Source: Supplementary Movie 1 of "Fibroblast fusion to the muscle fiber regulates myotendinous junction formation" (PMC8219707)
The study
The authors examine which cell lineages contribute to mouse limb muscle near the muscle-tendon junction, using single-cell sequencing, RNA in situ hybridisation and lineage tracing. Classically, limb myogenic cells come from somites, while connective-tissue fibroblasts come from lateral plate mesoderm (LPM).

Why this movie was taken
It follows the two lineages live in a mixed primary culture from limb muscles of newborn (P0) Prx1Cre; Rosa nT-nG mice, kept in low-serum medium to promote muscle differentiation. Without Cre activity nuclei carry tdTomato (red; myogenic cells here); in cells with Prx1Cre activity they carry EGFP instead (green; LPM-derived fibroblasts and related interstitial cells). Grey is transmitted light showing cell outlines. Single panel, 0.76 x 0.57 mm; scale bar 200 µm. The printed clock runs from day 0, 7:00 to day 0, 18:00, in 45 frames (about 15 min apart if evenly spaced). What clock zero refers to is not stated; the related figure gives 48 h in differentiation medium. The supplement says a yellow arrow marks one fibroblast.

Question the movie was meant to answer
How do green-nucleus cells behave over time relative to red-nucleus cells and forming myotubes?

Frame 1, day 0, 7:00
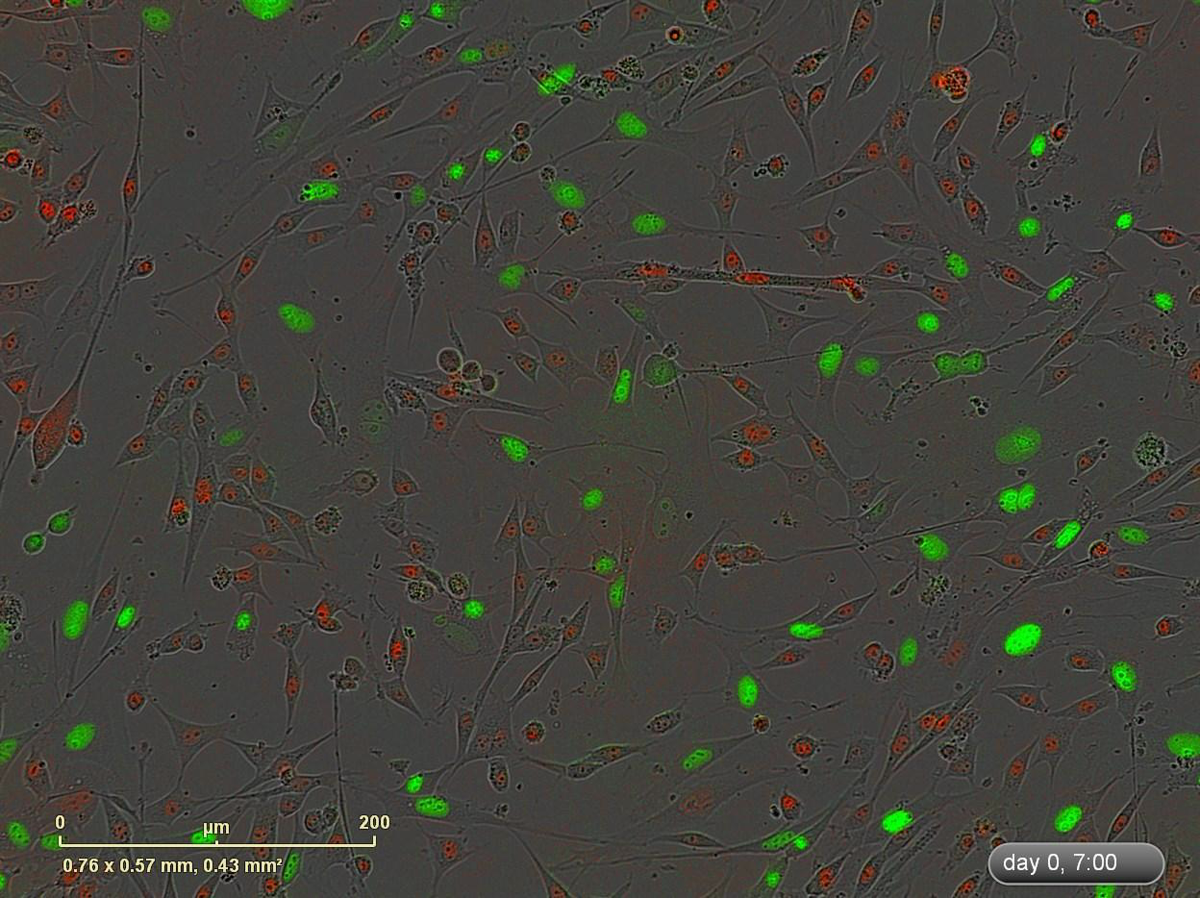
This culture rebuilds newborn limb muscle as two mixed populations. Myogenic cells, classically somite-derived, keep nuclear tdTomato, while cells with a history of Prx1Cre activity, mostly LPM-derived fibroblasts and interstitial cells, have recombined the reporter permanently and carry nuclear EGFP. In low serum, myoblasts normally leave the cell cycle, align, adhere and fuse through Myomaker and Myomerger into multinucleated myotubes, while fibroblasts lay down matrix and signal to them. The movie tests whether EGFP cells remain separate neighbours or join the forming myotubes. Because a syncytium shares its cytoplasm, newly made nuclear reporter could enter nuclei of either origin, so a fusion might eventually show as mixed label.

Differentiation is under way but patchy. Most tdTomato cells are still single, small and spindle-shaped, some lying side by side, whereas a long thin fibre in the upper centre holds several tdTomato nuclei in a row, as expected of a young myotube. EGFP nuclei are generally larger and oval, many in broad, thinly spread cells typical of fibroblasts. They are interspersed among the myogenic cells, so contact is possible almost everywhere. Some EGFP nuclei sit in close pairs, which could be recent daughters, touching neighbours or binucleate cells; a single frame cannot separate these. Granular, rounded bodies are probably dying cells.

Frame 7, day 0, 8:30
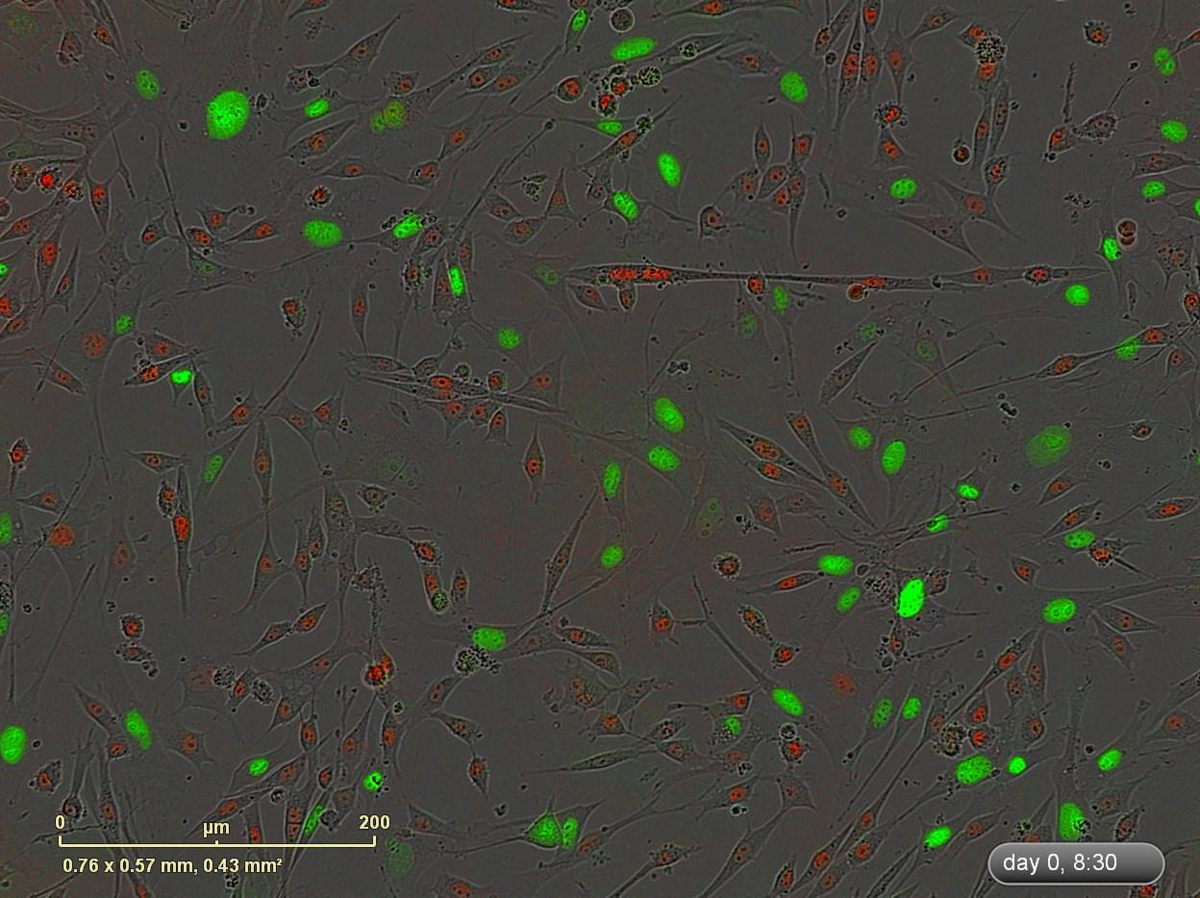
Two nuclei of different origin are probably sharing one cytoplasm near the top of the culture, the first sign here that LPM-derived cells can join myogenic ones. At 7:00 one nucleus of a side-by-side pair is EGFP-only and the other carries both reporters; by 8:30 they touch, have crawled about 75 µm as a unit, and look alike. EGFP's share of their signal goes from about 0.85 and 0.45 to about 0.7 in both, as exchange through a fused cell would produce. The start of this fusion precedes the recording.

The LPM-derived cells are also proliferating. Toward the lower right, an EGFP fibroblast rounds up and its label spreads at about 7:45, as expected when the nuclear envelope breaks down, and two small nuclei are present by 8:15 and have moved apart by 8:30. Division therefore explains some close EGFP pairs. A nearby, very bright EGFP cell crawls roughly 75 µm, so the fibroblasts keep changing neighbours.

The young myotube becomes straighter, and two of its three tdTomato nuclei pack toward one end. Microtubule motors gather nuclei in other young myotubes and may do so here. No EGFP nucleus clearly enters it yet.

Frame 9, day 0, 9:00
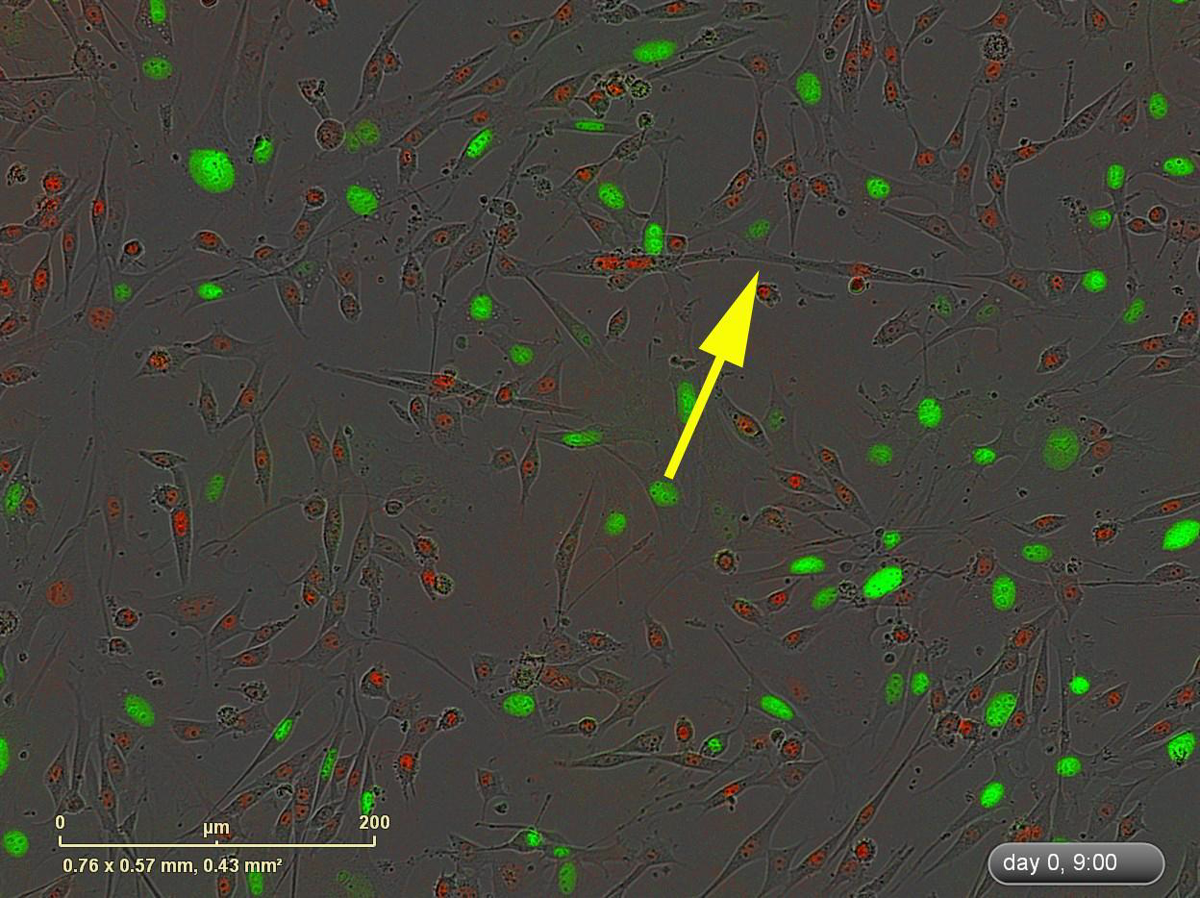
LPM-derived cells are now converging on the young myotube, bringing the two lineages into close contact without a demonstrated fusion. The arrow, first shown at 8:45, appears to single out a weakly EGFP-positive nucleus just beside the middle of the fibre. At 8:30 a similarly dim nucleus lay on the opposite side, so this cell may have crossed over or under the myotube, though the 15-minute gap makes its identity uncertain. A brighter EGFP cell moves more traceably, its nucleus travelling roughly 40 µm to reach the edge of the packed tdTomato nuclei by 9:00.

Both approaches fit ordinary fibroblast crawling, perhaps guided by matrix or adhesion to the fibre, or the start of fusion. Neither nucleus is clearly inside the syncytium or aligned in its row, and the fibre's nuclei remain tdTomato-positive, as expected before any detectable reporter sharing. The fibre's middle is now slightly bent, possibly from cell traction.

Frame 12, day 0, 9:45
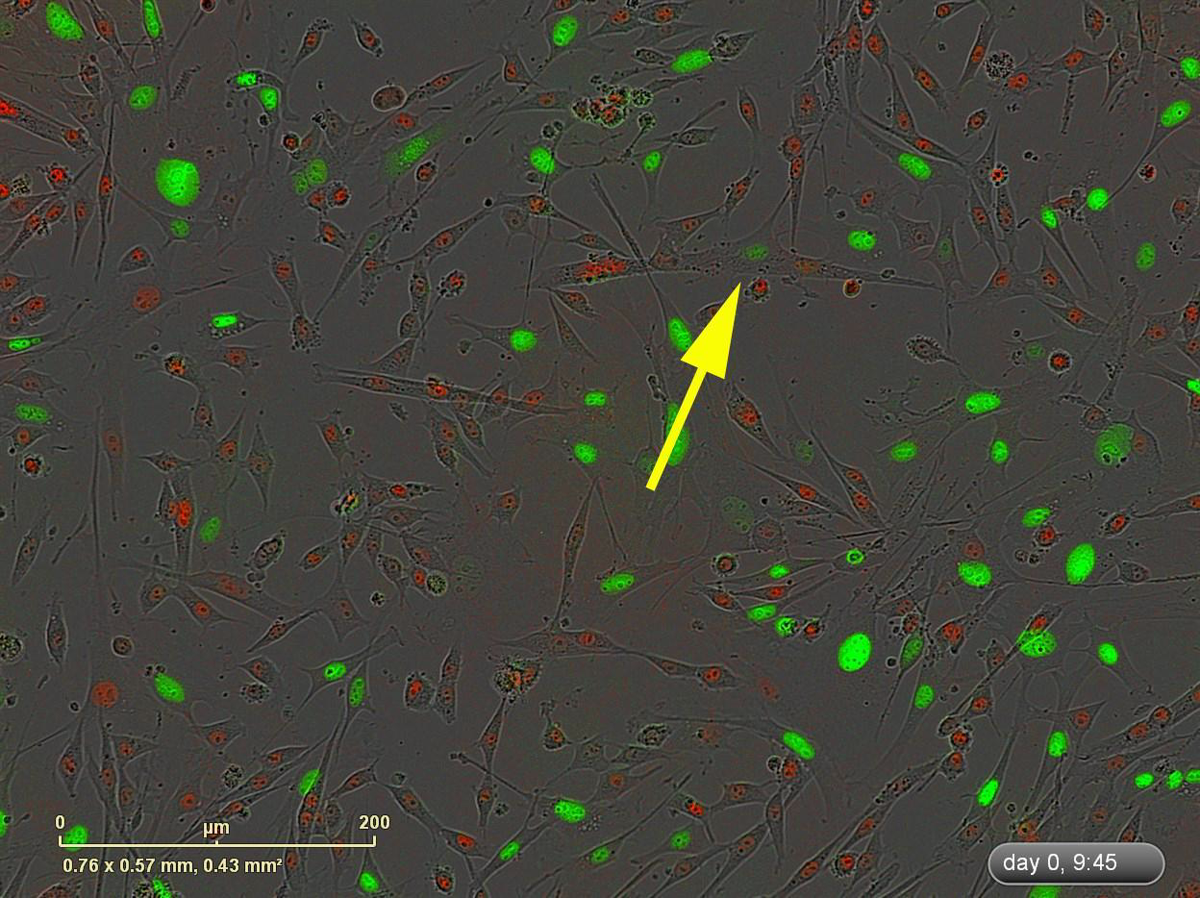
The arrowed LPM-derived cell is probably fusing with the myotube, whereas its brighter neighbour was only passing. The cell spreads against the fibre at 9:15, and by 9:30–9:45 the boundary between them is no longer visible: the fibre's dark granules continue around the EGFP nucleus in one broad body. The nucleus shifts about 15 µm toward the fibre and lies within its outline.

The label begins to change as shared cytoplasm would predict. The fibre's nearest tdTomato nucleus, still about 30 µm from the arrowed one, gains EGFP: the share of its signal rises from about 0.17 at 9:00 to 0.30 at 9:45, while most single tdTomato cells stay near 0.18. No EGFP nucleus lies over it, so overlap is an unlikely cause. The arrowed nucleus itself has not yet gained tdTomato.

The brighter cell reaches the fibre at 9:15, lies beyond it by 9:30 and moves on, trailing a thin process across it, so contact alone does not commit these cells to fuse.

Proliferation continues too: at lower right, EGFP spreads through one cell at 9:15 and two small nuclei follow at 9:30. Another EGFP cell, at upper left, shows similar spreading at 9:45, probably entering mitosis.

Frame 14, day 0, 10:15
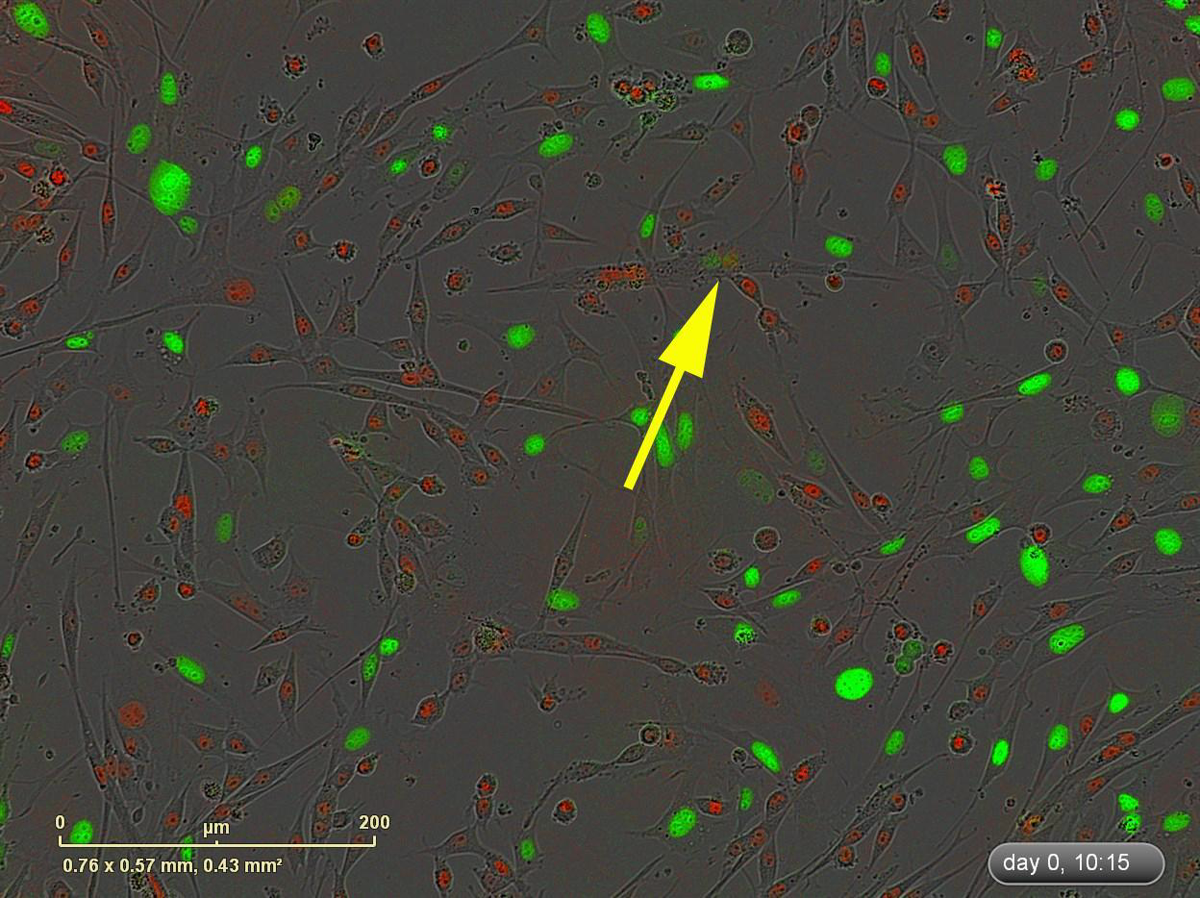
The arrowed LPM-derived nucleus now behaves as part of the myotube, and reporter sharing makes fusion the best explanation. Over 30 minutes it travels about 25–30 µm along the fibre toward the packed tdTomato nuclei. The fibre's own tdTomato nucleus on its other side closes in faster, by about 50 µm, and by 10:15 the two lie side by side. Such gathering fits transport by dynein and kinesin on microtubules, which positions nuclei in other young myotubes (PMC8500715), although no motor is labelled here.

This partner keeps gaining EGFP: its share of the signal rises from about 0.30 to 0.47. The rise began while the nuclei were still well apart, so the present contact cannot be its whole cause. The packed nuclei farther off remain mostly tdTomato, as expected if EGFP reaches the nearest nucleus first.

The mixed-label pair at upper left also stays together, behaving as a binucleate cell.

The EGFP lineage keeps dividing: a cell at lower right rounds up at 10:00 and is two small daughters by 10:15. The suspected mitosis at upper left has finished too, leaving two separated nuclei.

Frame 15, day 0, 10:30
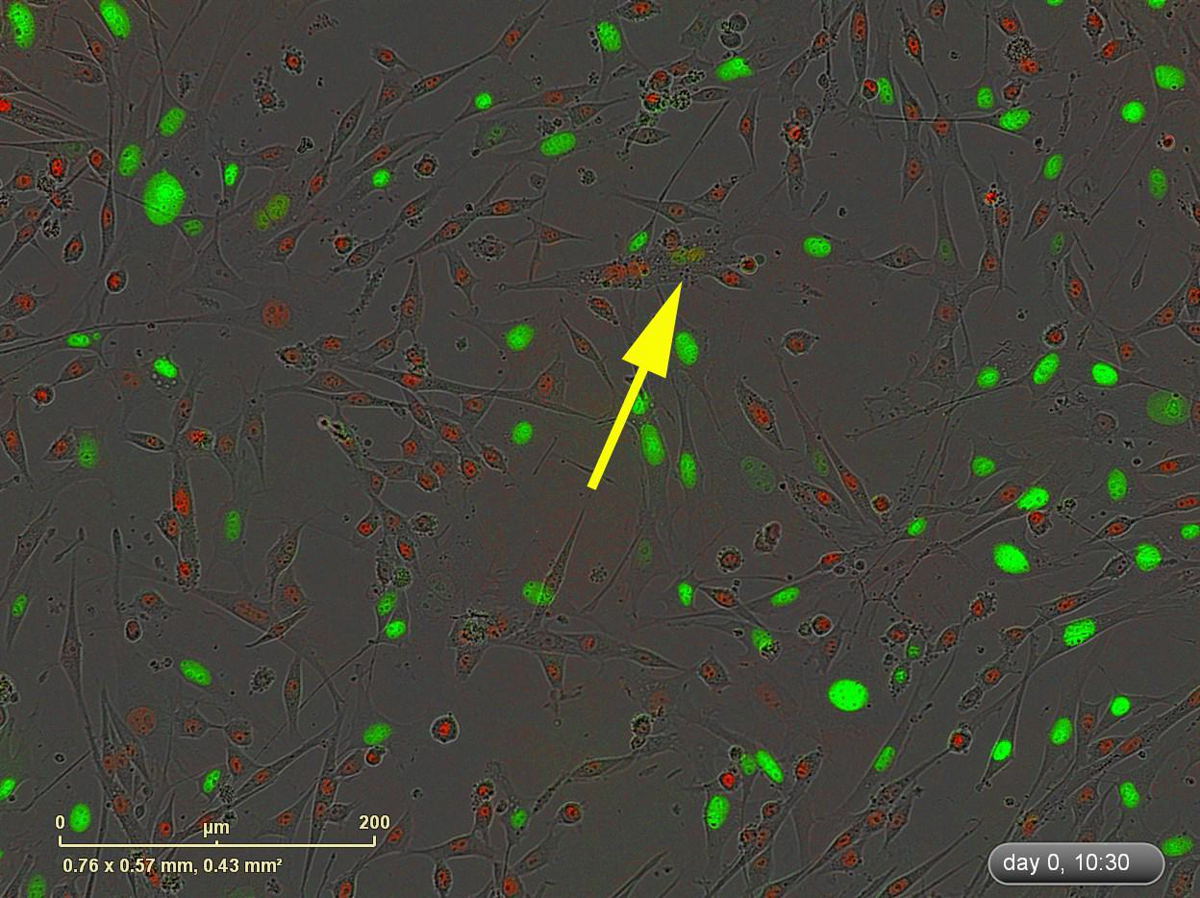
The myotube is contracting lengthwise, and its LPM-derived nucleus both moves with it and takes up tdTomato, completing a two-way exchange of reporters. Between 10:15 and 10:30 the fibre's long, thin arm beyond the arrowed nucleus largely disappears, probably because its adhesions released and the cytoskeleton pulled it in. A rounded tdTomato cell that sat on this arm is now about 50 µm closer to the fibre's middle, probably dragged along, and the middle looks broader.

The arrowed nucleus and its mixed-label partner travel roughly 20–25 µm as a pair, narrowing the gap to the packed tdTomato nuclei, which barely move. Retraction and motor transport could both contribute. The pair's labels are converging: EGFP's share falls from about 0.78 to 0.63 in the arrowed nucleus and reaches about 0.51 in its partner. Their closeness could blur this somewhat, and the dragged cell shows that attachment can mimic joint movement, but neither explains the partner's earlier gain.

At lower right, the new EGFP daughters have separated further and are losing their rounded shape, consistent with re-spreading after division.

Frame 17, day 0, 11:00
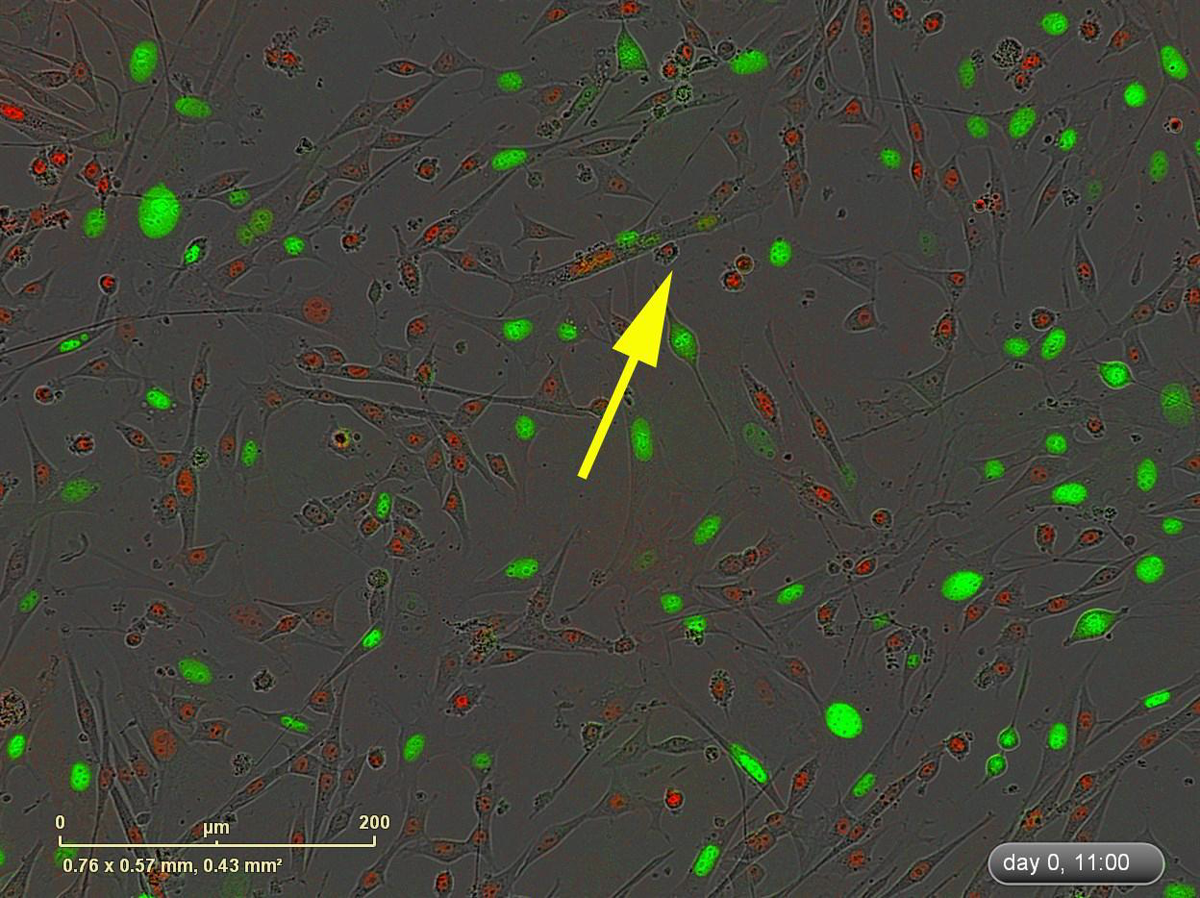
The myotube re-extends into a broad, straight band with a new arm, and both reporters are now spreading to all its nuclei. The rounded tdTomato cell dragged inward earlier lies apart, so that attachment has probably been lost. The arrowed nucleus and its partner separate: over 30 minutes the arrowed one moves roughly 20 µm in step with the packed tdTomato nuclei, while its partner moves a similar distance into the new arm. Motors carrying nuclei both ways in shared cytoplasm, plus elongation, could explain this.

Their separation strengthens the case for fusion. The partner keeps a strong mixed label (EGFP share about 0.57) some 35 µm from the arrowed nucleus, with no EGFP cell over it, which overlap cannot explain. The packed nuclei, nearly tdTomato-only at 10:15, also gain EGFP, to a share of about 0.3. A brighter EGFP nucleus overlaps the fibre beside the row and may add to this locally.

EGFP cells keep cycling: at lower right, label spreads through one at 10:45 and two small daughters are present by 11:00. Similar spreading in a few others suggests more mitoses are beginning.

